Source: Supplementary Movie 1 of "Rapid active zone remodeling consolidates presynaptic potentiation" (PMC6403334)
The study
The authors use Drosophila larval neuromuscular junctions to study how presynaptic active zones respond when postsynaptic glutamate receptors are blocked or mutated, and which scaffold, release and transport proteins are involved.

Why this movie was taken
It is part of the work on how active zone proteins are handled in motor neuron axons. An intact third-instar larva, anaesthetised with desflurane, was filmed by time-lapse confocal microscopy; the axons shown are in segment A2, and the methods say axons were imaged just after they leave the ventral nerve cord. Motor neurons (Ok6-Gal4) express BRP-D3-Straw, a tagged fragment of the scaffold protein BRP (shown green), and Unc13A-GFP, a tagged release factor (shown magenta). No drug treatment or transport mutation is stated for this movie. Three stacked panels show the same field: green on top, magenta in the middle, merge at the bottom. White arrowheads were added by the authors. The methods give 5 min of imaging per recording; the frame interval, the span of this clip and the scale are not stated, and the frames carry no clock or scale bar.

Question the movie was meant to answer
How do the BRP and Unc13A signals behave over time in the axons, and how do the two relate to each other?

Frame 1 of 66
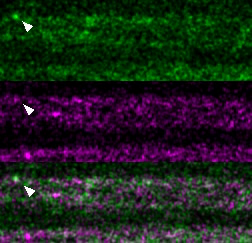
Motor neuron axons run side by side here in two bundles, just after leaving the ventral nerve cord, carrying material between cell bodies in the cord and neuromuscular junctions on the body-wall muscles. Active zone proteins are made mainly in the cell body. From other work, BRP travels out in packets hauled along microtubules by kinesin motors, with adaptors such as Aplip1. At the terminal, BRP builds the scaffold and Unc13A helps make vesicles ready for release near calcium channels. BRP-D3-Straw is a fragment that associates with endogenous BRP, so its puncta probably report BRP-containing cargo. The recording asks whether such cargo moves, and whether Unc13A shares the carrier or travels separately.

At this moment most of both proteins appears as low, grainy signal along the axons, which could be soluble protein, small unresolved packets and detector noise. One compact BRP punctum stands out at the edge of the wider bundle, beside the arrowhead, with only weak Unc13A signal at the same place, so co-packaging is possible but unproven. Unc13A is concentrated in at least two brighter puncta, one in each bundle, with no matching BRP peak. Some Unc13A may therefore sit on BRP-poor cargo. A single frame cannot separate moving from stalled packets, nor show which way they travel.

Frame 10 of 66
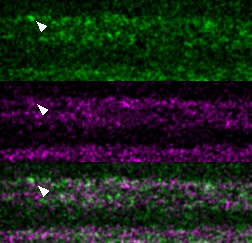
The BRP cargo is moving: the marked punctum stays compact and advances along the edge of the wider bundle by about two and a half times its own width. Directed progress over successive positions favours motor-driven transport along microtubules over diffusion, and BRP patches farther ahead in the same bundle hold their place, so tissue drift does not explain it. Brief standstills come from repeated images, so they are not evidence of motor pausing. The direction is probably outward, as expected for newly made BRP, but the frames do not show which end faces the nerve cord.

Weak Unc13A signal stays near the punctum and is clearest midway, supporting some shared packaging, although it barely exceeds the axonal background.

The brighter Unc13A punctum in the same bundle shifts the same way, with a larger first step than the BRP packet, then disappears, perhaps by leaving the focal plane or dispersing. The one in the neighbouring bundle moves forward at every new image, covering about the same distance as the marked packet while growing dimmer. Both lack a clear BRP peak, so some Unc13A may travel on carriers with little BRP-D3-Straw.

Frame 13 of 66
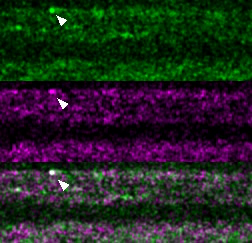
The marked cargo now carries a clear peak of both proteins, the strongest evidence so far that BRP and Unc13A share a transport packet. Unc13A, barely above background there at frame 10, forms a compact punctum coinciding with BRP-D3-Straw. Both signals sharpened together as the whole tissue shifted, so the packet probably came into better focus; Unc13A joining it en route is possible but less likely.

The tissue slid forward along the axons as well as sideways: BRP patches farther ahead in the same bundle are displaced forward by about one and a half packet widths. That accounts for nearly half of the packet's large jump. The remainder, roughly two widths relative to those patches, is still progress along the axon and fits motor transport.

A second BRP punctum, behind the first and deeper in the bundle, overlaps weaker Unc13A, while an elongated BRP patch farther ahead has little matching Unc13A. Packets may thus differ in content. The BRP-poor Unc13A puncta followed up to frame 10 cannot be picked out in this image, which interrupts their tracks without undoing their earlier steps. Shared packets would deliver scaffold and release factor together.

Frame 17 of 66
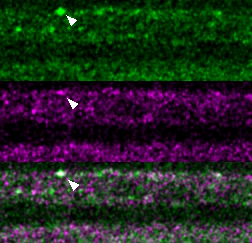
The marked packet makes another forward step and still carries both proteins, so BRP and Unc13A have now moved together rather than merely overlapping once. It advances by a little more than its own width along the bundle edge, while the second BRP punctum, deeper in the same bundle, keeps its position along the axon and shifts only slightly sideways with the tissue. That neighbour serves as an internal reference: drift cannot explain the marked packet's advance, which fits motor transport, whereas the second packet is probably paused or not engaged with a motor.

BRP-D3-Straw looks brighter and both signals stretch along the axon, while Unc13A is slightly weaker; movement during the scan or a focus change could do this, so I would not infer cargo exchange.

Farther ahead, a fainter spot with both proteins appears at the same edge, possibly another shared packet. The elongated BRP patch has largely faded, which weakens my earlier use of it as evidence for BRP-only cargo.

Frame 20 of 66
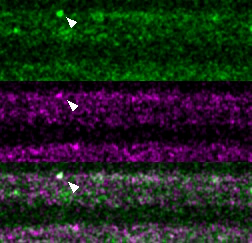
The marked packet slows without truly stopping, and still carries BRP and Unc13A together. It holds almost the same place in the field only because the tissue is sliding back: the second BRP punctum and the mixed spot farther ahead both slip backward by well over half a packet width, as well as sideways. Relative to them the packet gains a little more than half its width. Only one new image covers this interval, so a short pause within a run or simply slower motor movement could both give this step, and the cause is not visible.

Both signals on the packet are now more compact, consistent with the earlier stretching being motion or focus blur rather than cargo exchange. Their persistent overlap strengthens the case for a shared carrier.

In the neighbouring bundle, an Unc13A punctum without a matching BRP peak lies ahead of where a dimmer one lay at frame 17, so it has moved forward while the tissue beside it slipped back. A BRP-poor Unc13A carrier that moves independently of the marked packet is therefore plausible.

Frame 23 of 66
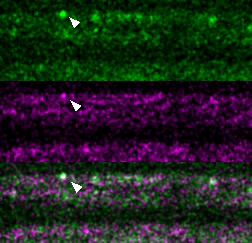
The marked packet keeps advancing: it gains about half its width in the field while the mixed spot farther ahead and the second BRP punctum slip backward again. Relative to these references it has moved by nearly its full width, slightly more than in the step to frame 20. That again favours motor transport over tissue drift, and shows the slow phase was brief. Unc13A stays with BRP on the packet through this step, and their tiny offset is too small to suggest separation.

In the neighbouring bundle, the Unc13A punctum moves forward too, by more than its own width and still without a matching BRP peak. This is its second forward step in a row since frame 17, and the tissue was moving the other way, so directed transport of a BRP-poor Unc13A carrier becomes more likely. The signal is noisy, though, and BRP below detection remains possible.

The second BRP punctum has dimmed and now overlaps weak Unc13A, more likely through a focus change than cargo exchange.

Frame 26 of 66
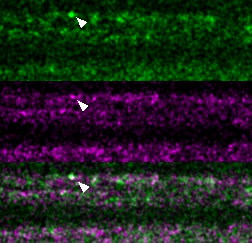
The marked packet makes another forward step, about one and a half times its own width, and carries BRP and Unc13A with it. The BRP-containing spots farther ahead hold their place or slip slightly backward, so tissue drift does not explain the step. With the advance at frame 23, this fits cargo speeding up again in a motor-driven run after its slow phase, although only one new image covers the interval.

Unc13A is dimmer on the packet and peaks slightly ahead of BRP, in the direction of travel. Motion between the two channel exposures could produce that lead if they were recorded sequentially; the two proteins occupying different parts of one carrier is also possible. Their continued joint movement argues against separation.

In the neighbouring bundle, the BRP-poor Unc13A punctum fades toward the uneven axonal signal. A peak lies about where its next forward step would put it, but similar peaks sit beside it, so this step is uncertain while the earlier ones still stand. Deeper in the marked bundle, a small spot with both proteins becomes clearer, possibly another shared packet entering focus.

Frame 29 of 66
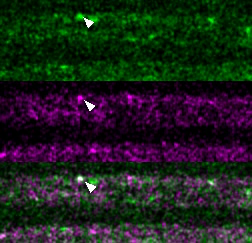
The marked packet continues its run, advancing by slightly more than its own width with BRP and Unc13A still together. The BRP spot just ahead stays almost in place along the axon, so the gap between them narrows; motor transport explains this better than the small sideways shift of the tissue.

Unc13A is again compact and bright, and its peak now coincides with BRP. The slight lead at frame 26 therefore more likely came from motion between exposures or noise than from a lasting separation of the proteins within the carrier.

The spot just ahead is now mainly BRP, with little of the Unc13A that overlapped it earlier; noise or focus could explain this as well as a difference in content. Much farther ahead, a nearly stationary spot sharpens with both proteins, perhaps a paused shared packet. The small mixed spot deeper in the bundle no longer stands out, weakening my frame 26 suggestion of another packet there.

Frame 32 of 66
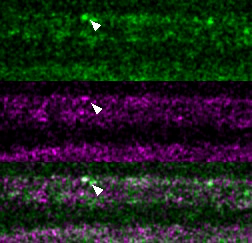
The marked packet keeps moving forward with BRP and Unc13A together, now by a little less than its own width. The nearly stationary BRP-containing spot much farther ahead slips slightly backward, so relative to the tissue the packet gains about one width, as expected of continuing motor-driven transport. Only one new image covers the interval, so this does not show that the motor is slowing.

Unc13A is dimmer on the packet and stretched along the axon but still centred on BRP, which stays compact. Its repeated dimming and recovery fits noise, focus or motion better than loss and reloading of cargo.

The packet has closed further on the BRP spot just ahead, which is fainter and still poor in Unc13A. The two remain distinguishable, so passing and merging are both still possible. Elsewhere, isolated Unc13A peaks in both bundles do not persist in place, giving no trackable evidence for a separate Unc13A carrier.

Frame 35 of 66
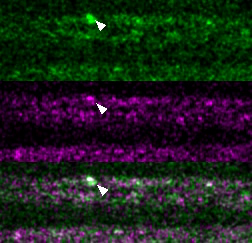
The marked packet has caught up with the BRP spot just ahead, and the two now touch. It advanced by somewhat less than its own width, while the nearly stationary spot much farther ahead slipped slightly backward, so motor-driven transport still explains the step better than drift. The BRP-D3-Straw signal is now one elongated body, but Unc13A stays compact on the arriving packet, and the BRP-rich part on its deeper side has little. The two cargoes therefore probably remain distinct, lying side by side below the resolution limit, perhaps on neighbouring microtubules or in adjacent axons. Passing is likelier than fusion, but only their next positions can tell.

The stationary spot farther ahead now has a clear Unc13A peak as its BRP dims, consistent with a paused shared packet seen under varying focus or noise. In the neighbouring bundle, a small spot with both proteins appears for the first time, possibly another shared packet, though one new image cannot show movement.

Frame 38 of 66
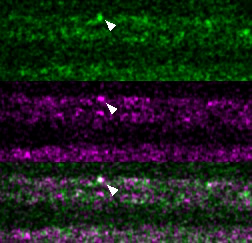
The marked packet has passed the BRP spot it was touching and continues alone, carrying BRP and Unc13A. It gains slightly more than its own width, while the nearly stationary spot much farther ahead barely moves. The packet is a single compact BRP punctum again, and a faint BRP streak with little Unc13A lies just behind it on the deeper side, where a bypassed cargo would be expected. This supports passing over fusion, as on neighbouring microtubules or in adjacent axons, although the streak is too weak to identify with certainty.

BRP is dimmer than when the two cargoes overlapped, probably because their signals no longer add. Unc13A remains bright and peaks very slightly ahead, too little to suggest separation.

Deeper in the same bundle, a BRP-poor Unc13A punctum appears without a clear predecessor, so its transport is untested. In the neighbouring bundle, a bright Unc13A spot may have advanced by a similar step, but the mixed spot noted at frame 35 is gone, so it is weak evidence for another packet.

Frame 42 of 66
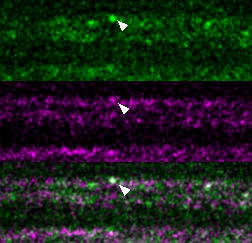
The marked packet makes a larger forward step, about twice its own width, and keeps BRP and Unc13A together. The nearly stationary mixed spot much farther ahead barely changes position along the axon and only moves slightly sideways with the tissue, so the advance again fits motor-driven transport. One new image cannot say whether the packet sped up smoothly or ran without a brief pause.

Behind the packet, the faint BRP streak has become a distinct, Unc13A-poor spot at nearly the same place along the axon. This strengthens the case that the packet passed another cargo without fusing with it: one was moving while the other was probably paused.

Unc13A is dimmer on the packet but centred on BRP again, so its slight lead at frame 38 does not suggest separation. The deeper BRP-poor Unc13A punctum is gone. In the neighbouring bundle, the Unc13A spot noted at frame 38 steps forward again by about one packet width with no BRP peak, so a separate moving Unc13A carrier gains support, though the spot is only a little brighter than its surroundings.

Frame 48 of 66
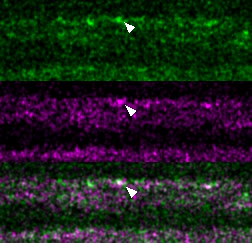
The marked packet slows sharply after its long step: it gains a little less than its own width, then only a small fraction of it, with BRP and Unc13A still together. The bypassed BRP spot behind and the mixed spot much farther ahead stay almost in place along the axon, so this is a real slowing relative to the tissue, unlike the standstill in the field at frame 20. It suggests a pause or slow phase between motor-driven runs, though its cause is not visible.

BRP is dimmer and slightly stretched on the packet while Unc13A is brighter; focus or noise explains this opposite change more simply than cargo exchange. The bypassed spot remains bright in BRP and poor in Unc13A, supporting a paused cargo of different content. Just ahead of the packet, a fainter BRP spot appears and then blurs into a streak, possibly another cargo but not yet trackable. The Unc13A spot in the neighbouring bundle makes one more forward step at frame 45, again larger than one packet width, and only then merges with the uneven axonal signal. It thus kept moving while the marked packet slowed, as expected if each carrier is driven separately.

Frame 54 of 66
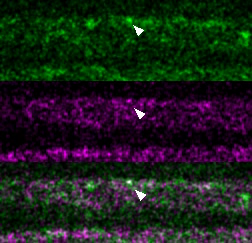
The marked packet resumes a slow, steady advance with BRP and Unc13A still together, so the slowdown at frame 48 was again a pause or slow phase. It makes two similar forward steps, each a little less than its own width, while the bypassed BRP spot behind stays in place along the axon. That contrast still fits motor-driven transport rather than tissue drift, although these steps are much shorter than the long run at frame 42.

Both signals first sharpen into one compact, coinciding punctum, then dim together without separating. Unc13A also fades across the wider bundle but not the neighbouring one, so a focus change explains the dimming better than cargo loss.

The bypassed spot changes shape but stays BRP-rich and Unc13A-poor, as does another nearly stationary spot much farther ahead and deeper in the bundle. Some BRP cargo may therefore carry little Unc13A. The possible cargo just ahead of the packet remains a diffuse patch that cannot be tracked.

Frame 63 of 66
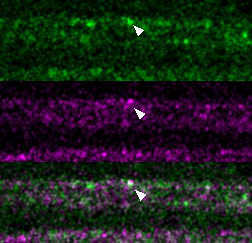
The marked packet has now paused, still carrying BRP and Unc13A together. Over three new images it stays almost in place, shifting by no more than a small fraction of its width, and its gap from the bypassed BRP spot behind is essentially unchanged. This standstill outlasts the slow phases at frames 20 and 48, ending the slow advance seen at frame 54. The motors may be detached, held at an obstacle or balanced by opposing motors; the movie cannot distinguish these.

The packet stays compact through most of the pause, so stopping does not visibly break it apart or separate the proteins. Unc13A dims and recovers, ending slightly ahead of BRP as BRP fades and spreads. With the packet halted, travel between channel exposures cannot easily explain that offset; noise or focus probably can.

Farther back along the same edge, a BRP punctum with little Unc13A appears, then fades, perhaps another cargo, though its movement is unproven. The bypassed spot also remains BRP-rich and Unc13A-poor.

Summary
Motor neurons make active zone proteins mainly in the cell body and, from other work, kinesin motors haul them along microtubules to the terminal. This movie shows one clear travelling packet, followed by frame number because there is no clock. At frame 1 it carries a BRP-D3-Straw peak and only weak Unc13A; from frame 13 both proteins form clear puncta that recur together to frame 63. The packet advances roughly 18 of its own widths along the bundle edge without an evident reversal. Part of its jump at frame 13 is the tissue sliding along the axons; the tissue then slides back, which largely explains the packet's near standstill in the field at frame 20. Against BRP spots that stay fixed in the tissue, the packet still makes steps of up to about two widths (frames 13 and 42), slows clearly at frame 48 and stands nearly still by frame 63. Intermittent motor transport explains this; tissue drift cannot. Between frames 29 and 42 it reaches and passes a BRP-rich, Unc13A-poor spot. The authors describe the transport as anterograde, away from the nerve cord; the frames alone do not identify the cord side.

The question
The movie answers it partly. For the marked packet the evidence is good: BRP and Unc13A move together in the same direction through runs and slow phases (frames 13 to 63, clearest at 29, 38 and 42), so they probably share a carrier. Before frame 13 its Unc13A is hardly above background, and small offsets later are within what noise, focus or motion could cause. Physical binding is not shown. Sharing may not be universal: the bypassed BRP spot (frames 42 and 63) has little Unc13A, and faint Unc13A puncta in the neighbouring bundle step forward with no BRP peak (frames 1 to 10, 17 to 23 and 35 to 45). Those tracks are noisy and short, and BRP below detection is possible. So few particles cannot give the co-transported fraction, and speed cannot be given without a clock and scale.

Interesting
1. The moving packet passes a nearly stationary BRP spot without visibly fusing (frames 29 to 42). Cargoes may use neighbouring microtubules, or lie in adjacent axons. I am fairly confident of the passing, not of the shared axon. Labelling single neurons and imaging at higher resolution would decide.

2. Cargo may vary in content: BRP with Unc13A, BRP with little Unc13A, and perhaps Unc13A with little BRP. The Unc13A-poor bypassed spot is also the paused one, but a mixed spot farther ahead is equally stationary and the BRP-poor Unc13A puncta seem to move, so content does not clearly predict movement; confidence is low. Endogenously tagged BRP and Unc13A, with content and speed measured for many packets, would test this and control for overexpression.

3. The packet keeps both proteins through a slow phase and a longer halt (frames 48 and 63), with no clear reversal. In other work on control larvae, BRP puncta moved in both directions, about twice as often outward, and few were stationary (PMC4536467), so a halt here is probably a temporary change in motor engagement rather than cargo disassembly. Confidence is moderate for intact cargo, low for the cause. Faster imaging with labelled microtubules, in Aplip1 or kinesin mutants, could test it.

